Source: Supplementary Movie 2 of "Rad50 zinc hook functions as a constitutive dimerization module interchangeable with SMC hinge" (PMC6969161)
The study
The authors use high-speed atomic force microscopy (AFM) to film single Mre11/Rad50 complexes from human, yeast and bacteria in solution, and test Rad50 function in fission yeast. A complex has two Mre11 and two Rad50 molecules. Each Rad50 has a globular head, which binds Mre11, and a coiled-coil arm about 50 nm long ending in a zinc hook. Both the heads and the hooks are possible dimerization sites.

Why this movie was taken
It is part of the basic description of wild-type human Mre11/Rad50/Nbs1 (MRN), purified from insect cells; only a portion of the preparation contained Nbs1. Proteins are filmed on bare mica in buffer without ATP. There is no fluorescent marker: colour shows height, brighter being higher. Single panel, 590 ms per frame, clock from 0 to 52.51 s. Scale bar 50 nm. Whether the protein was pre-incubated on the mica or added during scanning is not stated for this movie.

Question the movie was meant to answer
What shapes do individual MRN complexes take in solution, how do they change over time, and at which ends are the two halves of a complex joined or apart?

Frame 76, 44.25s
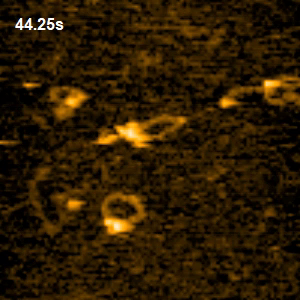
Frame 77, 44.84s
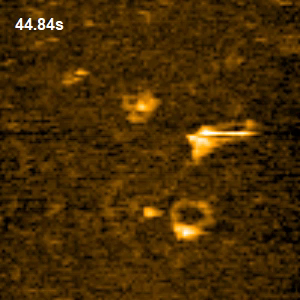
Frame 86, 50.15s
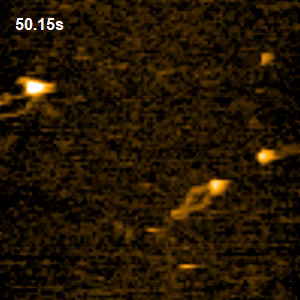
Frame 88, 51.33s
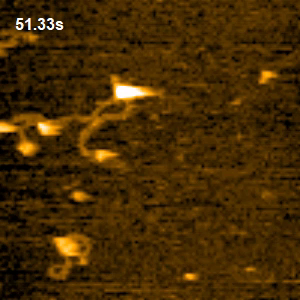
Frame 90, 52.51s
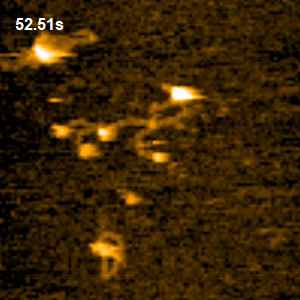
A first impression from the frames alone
Four arms of roughly one coil length meet at one node, a candidate hook-to-hook contact between two MRN dimers. Seen: two coils from the tall head, the J-strand to a separate globule and the strand to a neighbouring globule converge on one junction in frames 87, 88 and 90. The junction looks slightly raised in frame 87. Judged roughly against the scale bar, each path from node to globule is about one Rad50 coil (50-65 nm). Random crossing would not require all four lengths to match. Established: hooks have been proposed to tether separate complexes. Inference: the hook end of a head-joined dimer may sit on, or exchange with, the hook end of a head-open dimer, giving a higher-order assembly rather than one dimer with open hooks. A chance overlap of crowded particles remains possible.

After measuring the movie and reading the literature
Four protein arms meet at one raised point
In one crowded cluster, seen in the last four frames of one movie, four arms of the DNA-repair complex MRN, each about one coil long, meet at one raised point for about 2 seconds; whether two complexes really touch by their hook ends or simply lie over each other was not tested and cannot be told from these images.

Tests the claim needs but did not get: an assembly or separation event, raw heights, a real arm-crossing control, a crowding-matched hook mutant and a chance-overlap rate. What follows concerns one cluster in one movie.

Human MRN pairs two Rad50 arms, with heads at one end and zinc hooks at the other. The paper argues that hooks stay shut while heads open, and that complexes stick together mostly by heads. The first reader saw a possible exception.

The structure is there. In 4 of 4 frames (87-90) four arms leave one node. Arms measure 39-45, 53-61, 56-62 and 57-64 nm; reference molecules traced the same way give 52.9 +/- 4.9, range 43-61. Twelve of 16 values are in range; four are not. The arms are about one coil each, but not equal. The left strand is least secure: it reaches the nearest globule, yet a strand continues to two others.

The raised node does not discriminate. It is 1.68-2.31 times the arm brightness; single hook tips are 1.74-1.99 times in 7 of 7 reference views; two strands with added heights would give 2.0. A better clue is that no hook-like bump persists elsewhere on the arms. Against it, the J arm shows one in 2 of 4 frames. That both hooks lie at the node is therefore likely but inferred.

Partners are unresolved. In one pairing a ring touches a head-open dimer by the hooks. In another, two head-open dimers share the tall head and cross near their hooks. The second bends less (137-172 degrees, against 41-82) and has a large head (330-400 px, against 142 in one ring), although head area depends on display scaling and streaks. Both pairings include one total above the reference 95-117 nm. Neither is excluded. Chance overlap among at least five head objects is simplest, about 60%.

Other movies do not help: 0 of 5 opened repeat it, and 4 show essentially one molecule. Hook-mutant arms touch neighbours briefly.

The nearest opened paper is the source. It mentions multimers in this movie and shows head-joined examples in Supplementary Fig. 2d, but not this node. What is left as new is one cluster without an assigned contact. A 2023 cryo-EM paper seen only in a reference list might already show hook-end joining.

Conclusion: observation confirmed, cause undecided; hook-end contact between closed dimers about 12%.

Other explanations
1. Adhesive contact between closed hooks of a ring and of a head-open dimer (about 12%). For: arms about one coil, one persistent raised node, stable for 4 of 4 frames. Against: 1 cluster only; 4 of 16 lengths outside the reference range; node below the hook-tip range in frame 88 and not clearly taller than one hook; the J arm plus left strand totals 118-123 nm, above the 95-117 nm of reference dimers; paper finds contacts mostly between globular domains.
2. Two head-open dimers joined at the tall head, strands crossing near the hooks (about 23%). For: this pairing bends less, 137-161 and 138-172 degrees between paired arms against 41-82 and 50-65 for rival 1; tall head covers 330-400 px above threshold against 142 px for one ring head in frame 84; fits head-joined multimers in Supplementary Fig. 2d. Against: totals are 98-106 and 113-122 nm, the second partly above range too; head area depends on a per-frame colour scale and a scan streak, and other large heads occur (359 px, frame 75); hook rings and U shapes also bend at the hook, so angle does not decide. A third pairing (right tall arm with J, 138-157 degrees; left tall arm with left strand, 74-96) is not excluded.
3. Exchange of hooks (about 3%): no change of partner recorded in 4 frames.
4. Scan artefact (about 2%): geometry repeats in 4 of 4 frames while the field drifts.

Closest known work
Nearest opened: PMC6969161 (source). Same: multimers of M2R2 in this movie, including head-open-ring (M2R2)2. Different: the paper places the contacts mostly at heads; left as new is only one unexplained cluster with a node near the hook ends. The paper also recounts the older model in which opened hooks of two complexes assemble to tether DNA; here there is no DNA and nothing shows hooks open.
PMC12446458 (opened at keyword passages): human MRN cryo-EM with DNA; says it remains to be shown whether coils form a rod all the way to the hook. No hook-end contact between complexes in the passages read.
PMC9061753 (not opened; abstract): yeast Mre11-Rad50 higher-order assemblies mediated by Rad50, in solution and on DNA.
Rotheneder et al. 2023 (Mol Cell), seen only in a reference list, not read; it could already report apex-to-apex joining, so novelty in print is not established.

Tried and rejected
Raised node as evidence of hook-hook contact: rejected, 7 of 7 reference hook tips are raised to a similar degree. First free-route traces went astray in frame 89 (left strand detoured along the J arm) and were replaced by waypoint traces. Equal arm lengths as proof of hook-end contact: weakened, 4 of 16 outside range and the left arm's end ambiguous. Arm angles: do not decide. Simulated crossing replaces a real crossing control, which was not found. Hook-mutant movie: not matched for crowding. PMC9061753 and Fig. 3 were left unopened when calls ran out.

